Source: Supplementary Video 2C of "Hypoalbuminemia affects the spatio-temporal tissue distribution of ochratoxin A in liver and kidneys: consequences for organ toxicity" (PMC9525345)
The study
The authors use two-photon intravital imaging of liver and kidney in anaesthetised mice to test how the level of serum albumin affects where the mycotoxin ochratoxin A (OTA), which binds strongly to albumin, goes in the tissue. They compare wild-type, heterozygous and homozygous albumin knockout mice.

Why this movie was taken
It is the kidney recording from a homozygous albumin knockout mouse, with no detectable serum albumin. Blue is OTA autofluorescence, plus any basal tissue autofluorescence; red is TMRE, a mitochondrial membrane potential dye given about 10 min before recording to show tissue morphology and the tubular epithelial cells. Blue over red looks magenta. Compartments considered are inter-tubular capillaries, tubular lumen and tubular epithelial cells. OTA (5 mg/kg) was injected as a tail vein bolus about 20 s after recording began, so the first frames are baseline. Single panel; the printed clock runs from 0.00 to 30.03 min. Scale bar 50 µm.

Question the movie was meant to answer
Without serum albumin, in which kidney compartments does the OTA signal appear, when, and for how long, and do all tubules behave alike?

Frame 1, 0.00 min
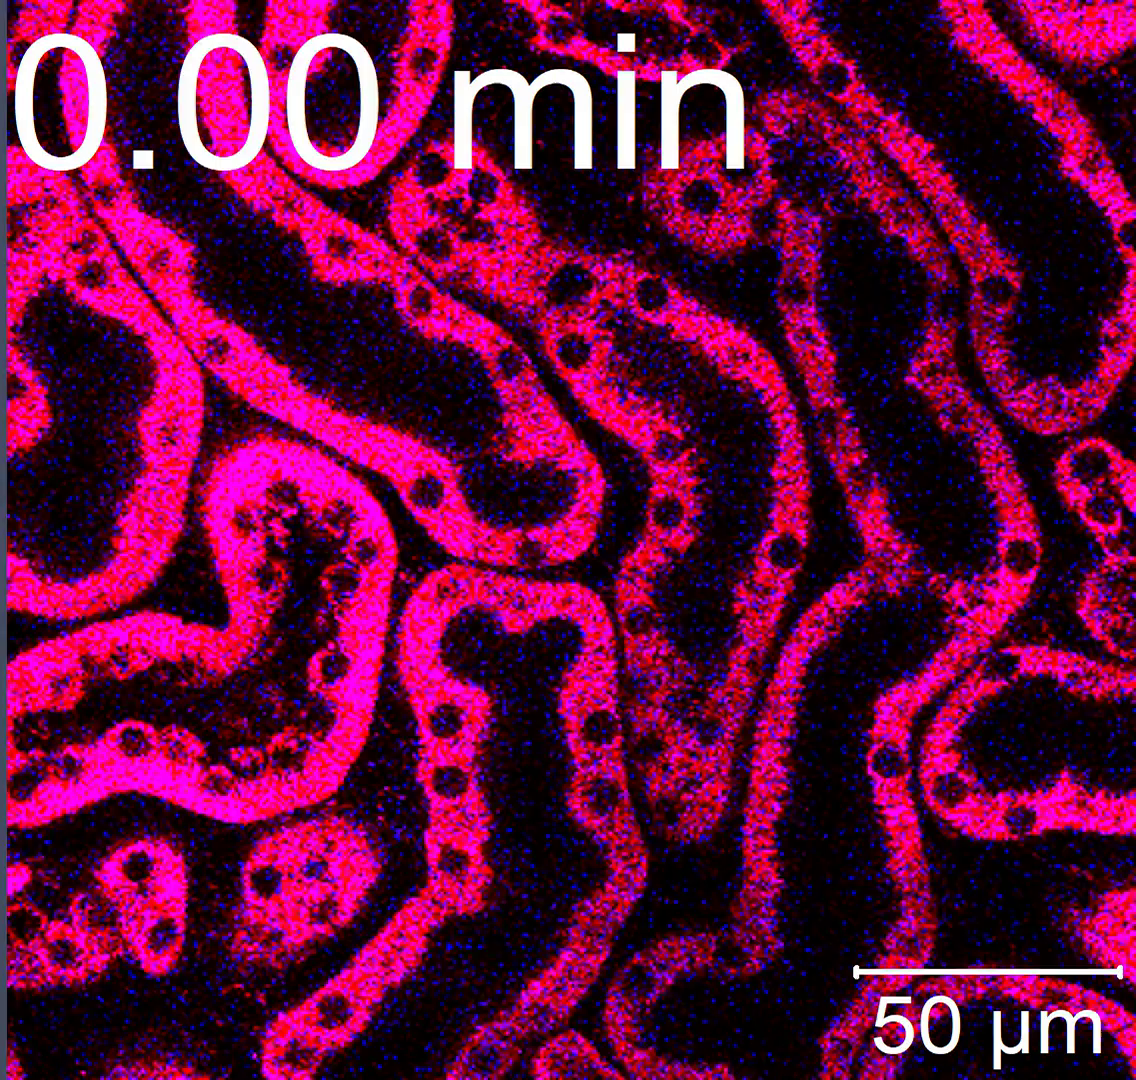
The kidney's superficial cortex is filmed here: convoluted tubules, each a single layer of epithelial cells around a urine-filled lumen, with capillaries in the narrow gaps between them. Mitochondria fuel solute transport in these cells, and TMRE gathers in them according to their membrane potential, leaving nuclei as dark discs. Most profiles, with fairly even TMRE across the wall, are probably proximal tubule, where basolateral organic anion transporters are known to take up OTA from blood. One tubule differs: its mitochondria are packed into a strong basal band and its nuclei bulge toward the lumen, an arrangement typical of distal convoluted tubule.

Normally albumin binds nearly all plasma OTA, restricting its filtration and slowing its clearance. Without albumin, far more toxin should be free to cross the glomerulus or enter cells from capillaries. The bolus will test which route dominates, and whether the two tubule types handle it differently.

No OTA has been given yet. Signal in its channel already overlaps TMRE in the epithelium, so it is endogenous, probably mostly mitochondrial NAD(P)H, and later cellular OTA must be judged against it. Lumens and capillary spaces are nearly empty in that channel, the lumens are open, and the epithelium looks energised and intact.

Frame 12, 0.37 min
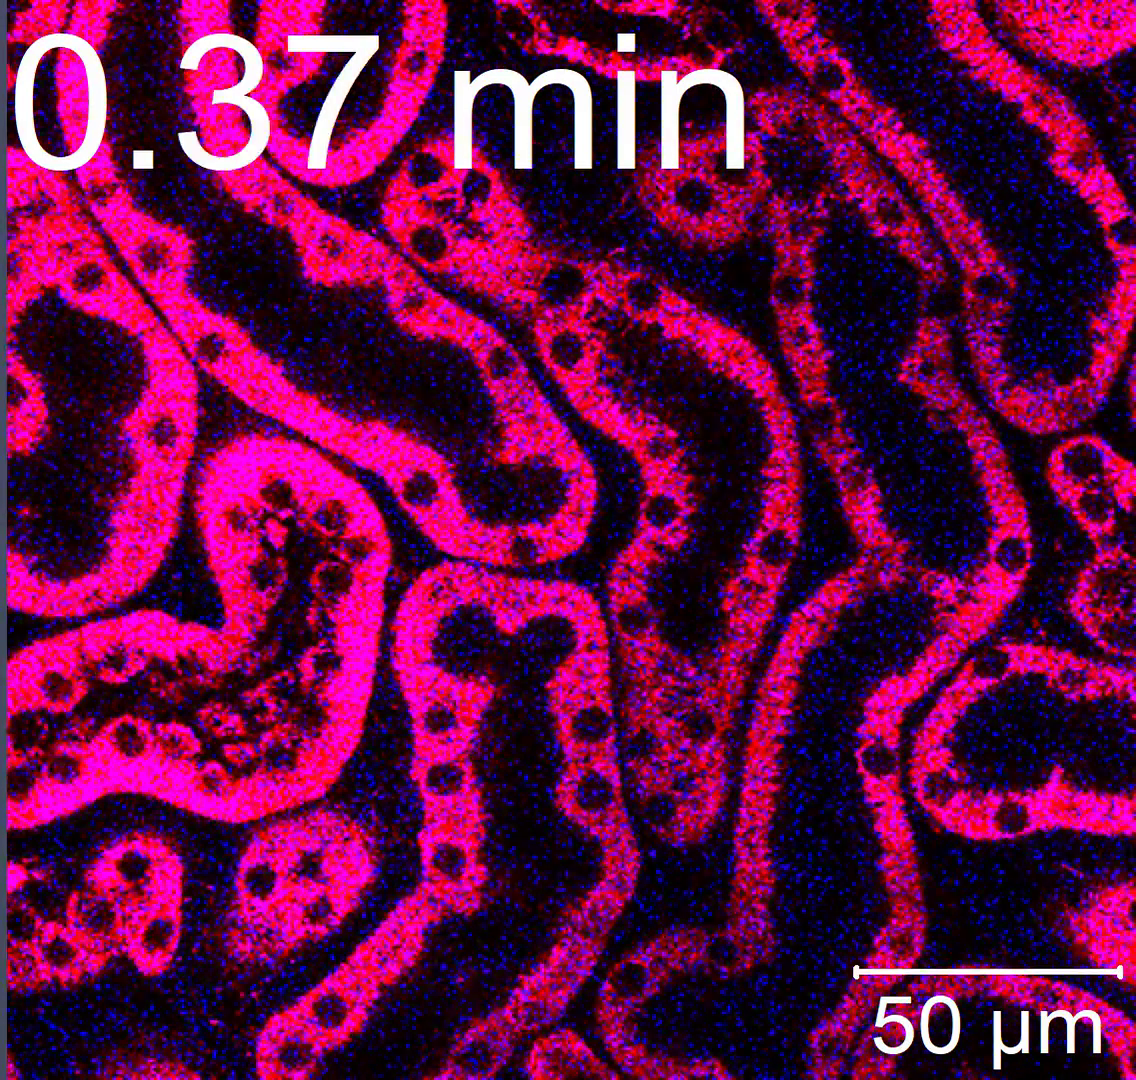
The OTA bolus has reached the cortex, and part of it is already being filtered into the urine. OTA appears in most capillaries at 0.27 min, while every lumen is still dark. Two seconds later, at 0.30 min, it enters the lumens of two tubules near opposite parts of the field edge, and by 0.33–0.37 min it has filled the wide, thin-walled lumens between them. The capillary signal peaks at 0.30 min and has lost roughly half its gain by 0.37 min, as expected when the first pass of a bolus mixes into the circulation.

Glomerular filtration explains this better than secretion: the capillaries fill almost together but the lumens fill one after another, and the epithelium rises only slightly, no more than spill from brighter neighbours could explain. The earliest lumens are probably proximal segments close to their glomeruli, with later ones further downstream. The presumed distal tubule's lumen remains dark, as its position in the nephron predicts. In the wild-type recording, capillaries still hold most of their OTA at the same delay and no lumen fills, so such rapid filtration fits OTA circulating largely unbound without albumin. TMRE still marks energised epithelium.

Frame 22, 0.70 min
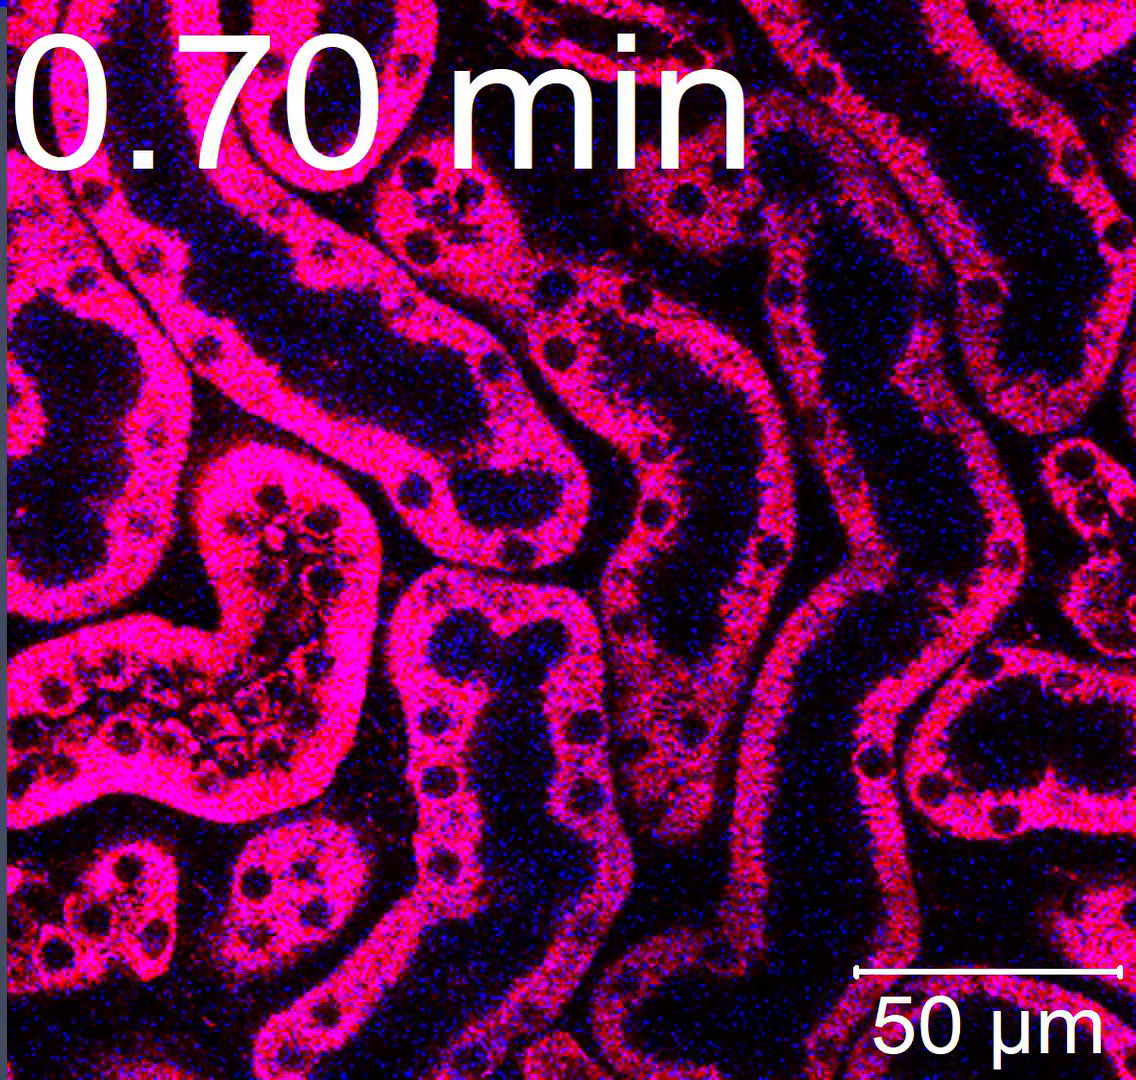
Filtered OTA is now moving along the nephrons as a pulse. Over these 20 seconds the two lumens that filled first lose most of the OTA they had gained, the wide thin-walled lumens hold and then begin to dim, and the lumens nearer the presumed distal tubule, almost dark at 0.37 min, are still filling. Capillaries fall to about a seventh of their peak gain, so lumens now stand out against the gaps between tubules. Luminal signal rising as plasma signal falls fits tubular fluid carrying filtrate downstream, probably concentrated somewhat by water reabsorption. Tubules differ in timing probably because the plane cuts each at a different distance from its glomerulus.

The epithelium is already taking OTA up. Proximal-type walls gain roughly 10–20% in the OTA channel while TMRE stays level, most in the forked tubule and the long tubule above the presumed distal one, and nuclei in the late-filling tubules, which lack mitochondrial autofluorescence, brighten too. The wild-type epithelium shows no such rise at this stage. Apical and basolateral entry cannot be told apart here. The presumed distal tubule shows no gain in lumen or wall; its narrower lumen comes with a small tissue shift, so is probably a change of plane.

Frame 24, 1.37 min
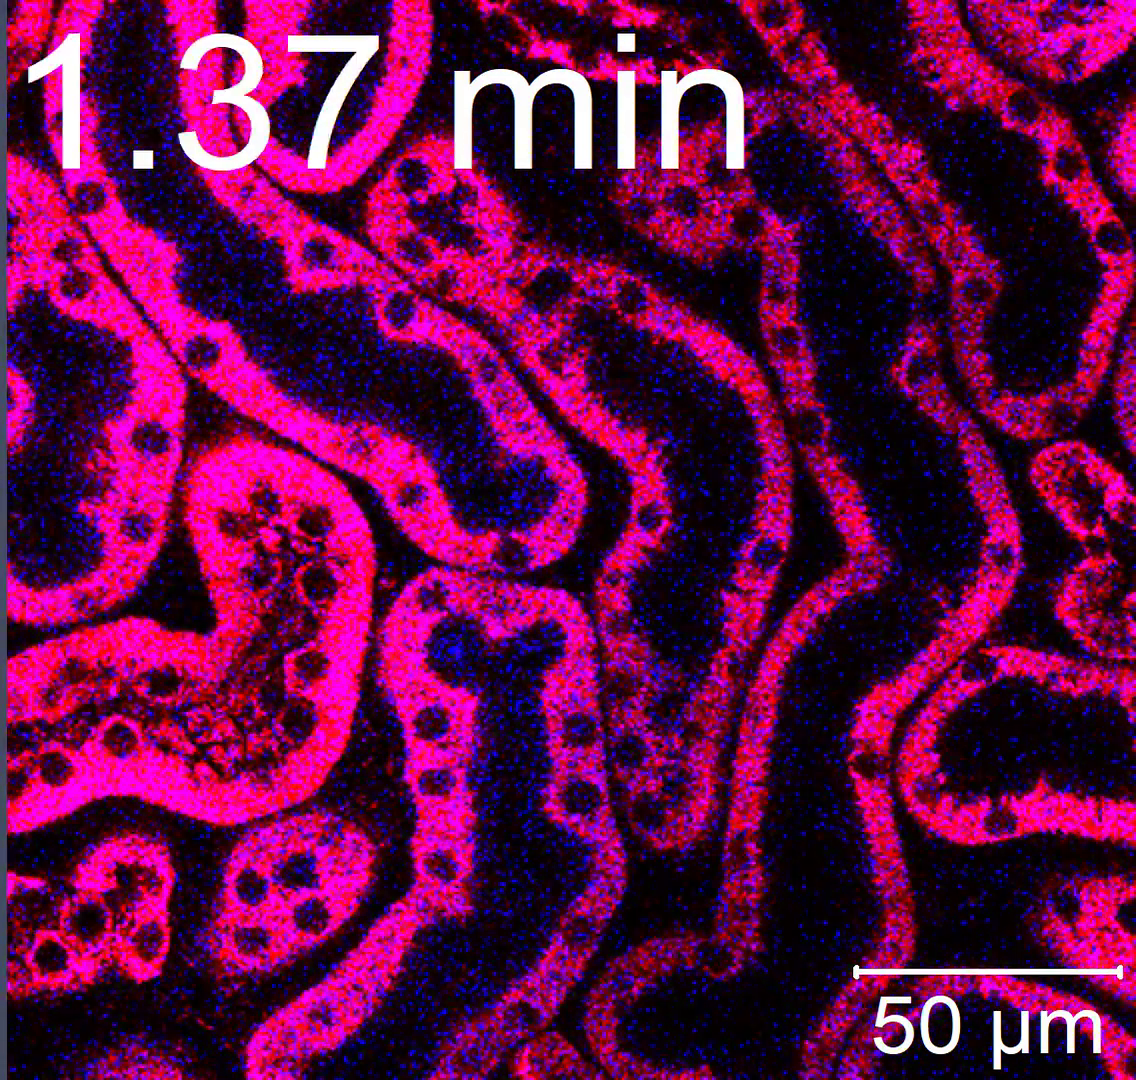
The filtered OTA pulse is leaving some nephron segments just as it peaks in others. The wide proximal-type lumens fade through 1.03 min and keep only a small part of their gain by 1.37 min, whereas lumens nearer the presumed distal tubule reach their highest OTA at about 1.0–1.4 min, or are still rising in the tubule at the field edge. As plasma OTA falls, fresh filtrate carries less toxin and probably flushes the earlier-filled segments first; water reabsorption may help raise the signal in later ones. Uptake by the cells could also remove luminal OTA.

That uptake is now visible in walls. The forked tubule, the long tubule and the one at the field edge go on gaining OTA relative to TMRE, while the wide tubules keep a smaller gain that is no longer growing. A slight TMRE decline contributes to the ratio, but the OTA-channel signal itself has risen in the late-filling walls. Their nuclei remain brighter than before injection without clearly growing, as a slight focal shift changes which nuclei are in view. The presumed distal tubule still shows no clear OTA in lumen or wall, and its basal mitochondria retain strong TMRE.

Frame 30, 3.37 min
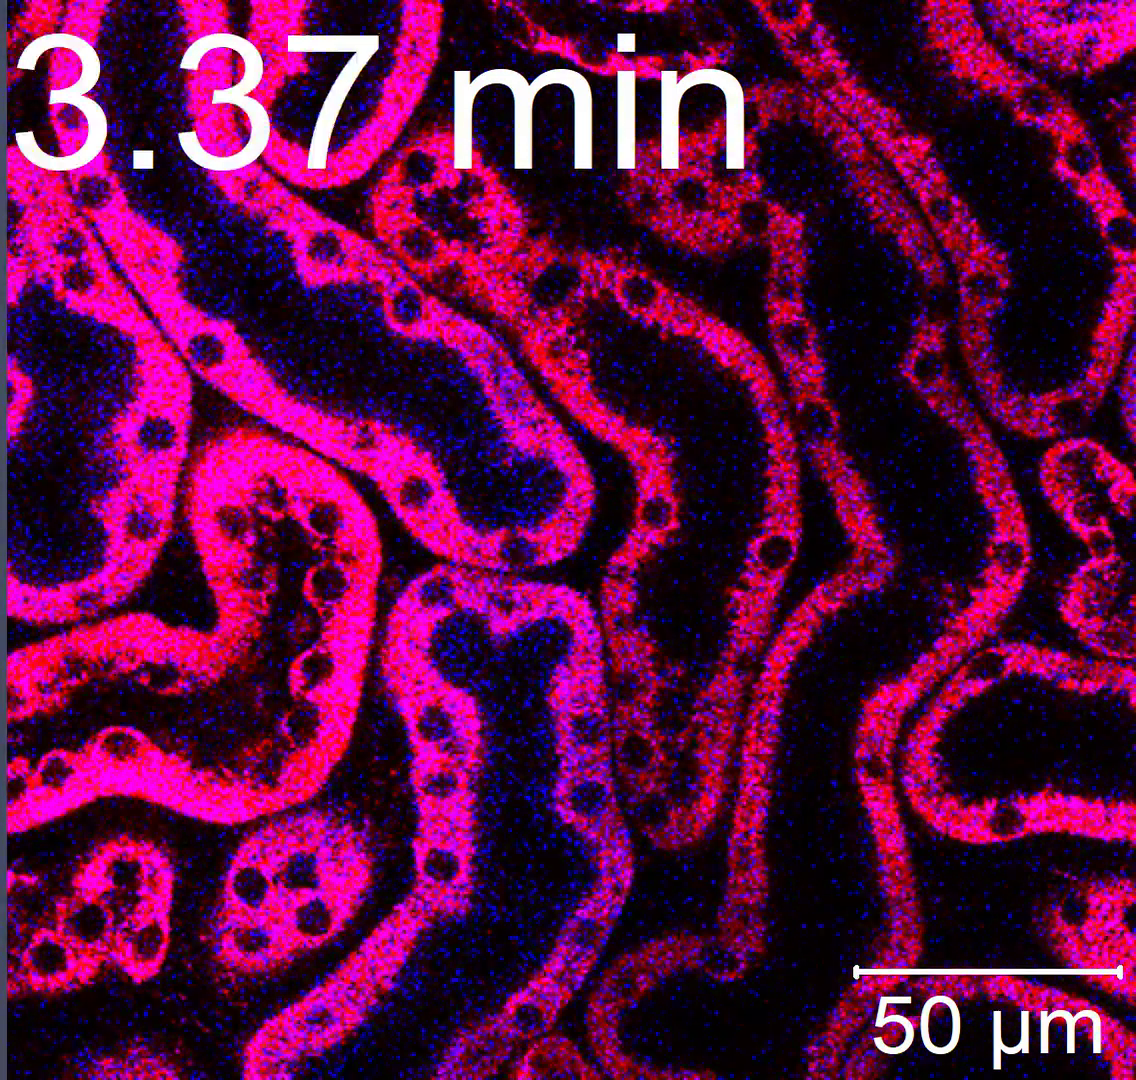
Proximal-type tubules are now diverging in both urine and epithelium. The wide, thin-walled segments have cleared their lumens, and the small OTA gain of their walls has gone as well, so their uptake was brief. The long tubule, the forked one and the one at the field edge hold OTA in their lumens, below peak, while their walls keep gaining: OTA-channel signal there is now about a quarter to two fifths above its pre-injection level, with only a slight fall in TMRE, and includes some nuclei. OTA also lies increasingly along the apical margin with a darker lumen core, suggesting that it collects in or on the brush border as luminal fluid clears. Cells gaining OTA while urine holds it and capillaries hold almost none makes apical entry plausible, but basolateral transport is not excluded.

The presumed distal tubule's lumen reopens between 2.37 and 2.70 min. It was equally open before injection and narrowed with earlier tissue shifts, so this is more likely a change of plane than distension by arriving fluid. It carries no clear OTA and its wall gains none. TMRE falls slightly across the field, probably helped by the shifting plane, without loss of the mitochondrial pattern.

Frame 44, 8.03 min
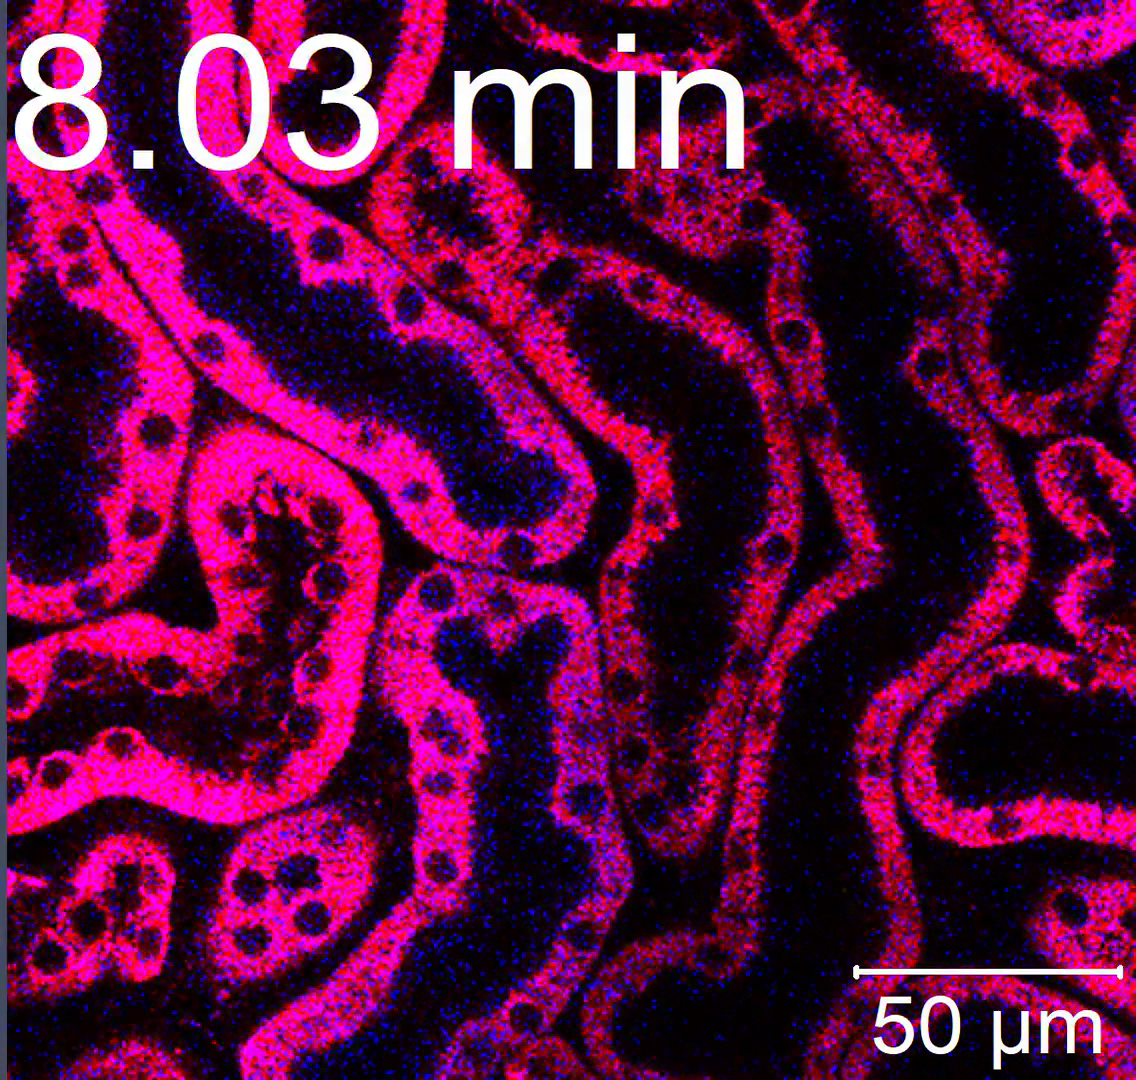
The retaining proximal-type tubules reach their greatest cellular OTA during this interval and then begin to lose it. OTA in the walls of the forked and long tubules is highest at about 4–6 min, then falls, leaving roughly three fifths to two thirds of the gain by 8.03 min; the tubule at the field edge peaks earlier and its wall is already close to its starting level. Nuclear signal follows the same course. Loss is therefore outpacing entry along whole walls, not only in parts of them.

Their urine clears in parallel. Lumen cores darken gradually, again first in the tubule at the field edge, while a rim of OTA persists along the apical surface of the long and forked tubules. That rim has outlasted the passing pulse by minutes, which supports OTA being held in or near the brush border, by binding or ongoing apical uptake; OTA leaving the cells into the lumen could feed it too. Capillaries show no clear signal. The early-cleared tubules do not refill, so no second filtered pulse is evident.

The presumed distal lumen stays open without clear OTA, and TMRE retention shows no general mitochondrial depolarisation.

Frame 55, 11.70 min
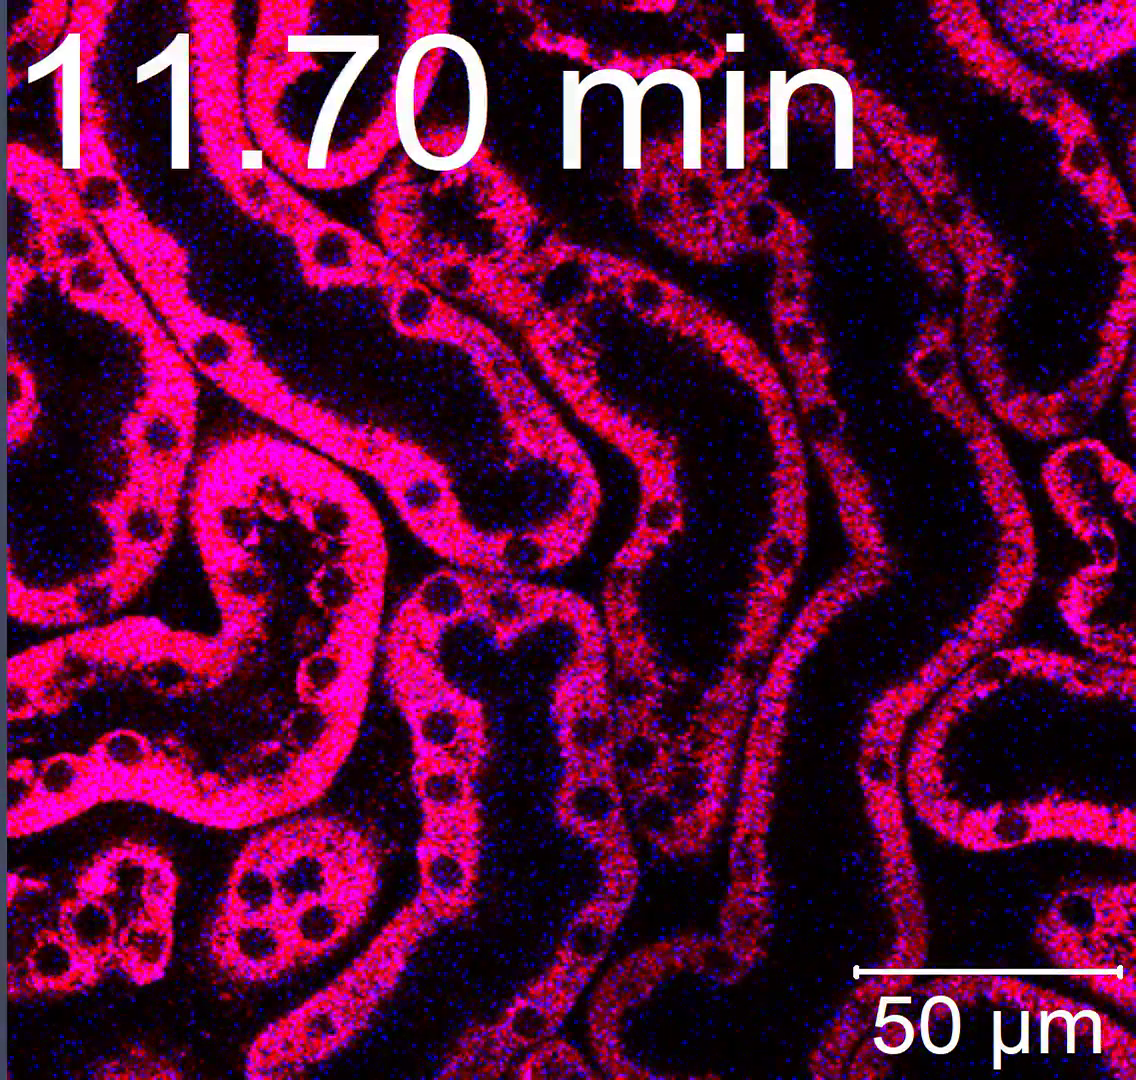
The retaining proximal-type tubules are now losing OTA from both urine and epithelium. Over these 3.7 minutes their luminal OTA falls to about a fifth to a quarter of its peak gain, and the excess along the apical border disappears. The rim was therefore a transient pool rather than a stable deposit, consistent with reversible brush-border binding or apical uptake that wanes as urinary OTA falls.

The walls of the forked, long and field-edge tubules return almost to their pre-injection balance of OTA channel and TMRE, as does the small round profile beside the forked one, and nuclei darken. TMRE stays level meanwhile, so this is loss of OTA rather than TMRE recovery. The epithelial gain halves about every two minutes, close to the 2.3 min measured in OTA-enriched tubular cells of wild-type mice at a higher dose (PMC8166722). Its exit route is unresolved: neither lumens nor capillaries brighten, but flow could dilute a slow efflux, and metabolism is also possible.

The presumed distal lumen still shows no clear OTA. Mitochondria retain TMRE throughout, so no general depolarisation accompanies clearance.

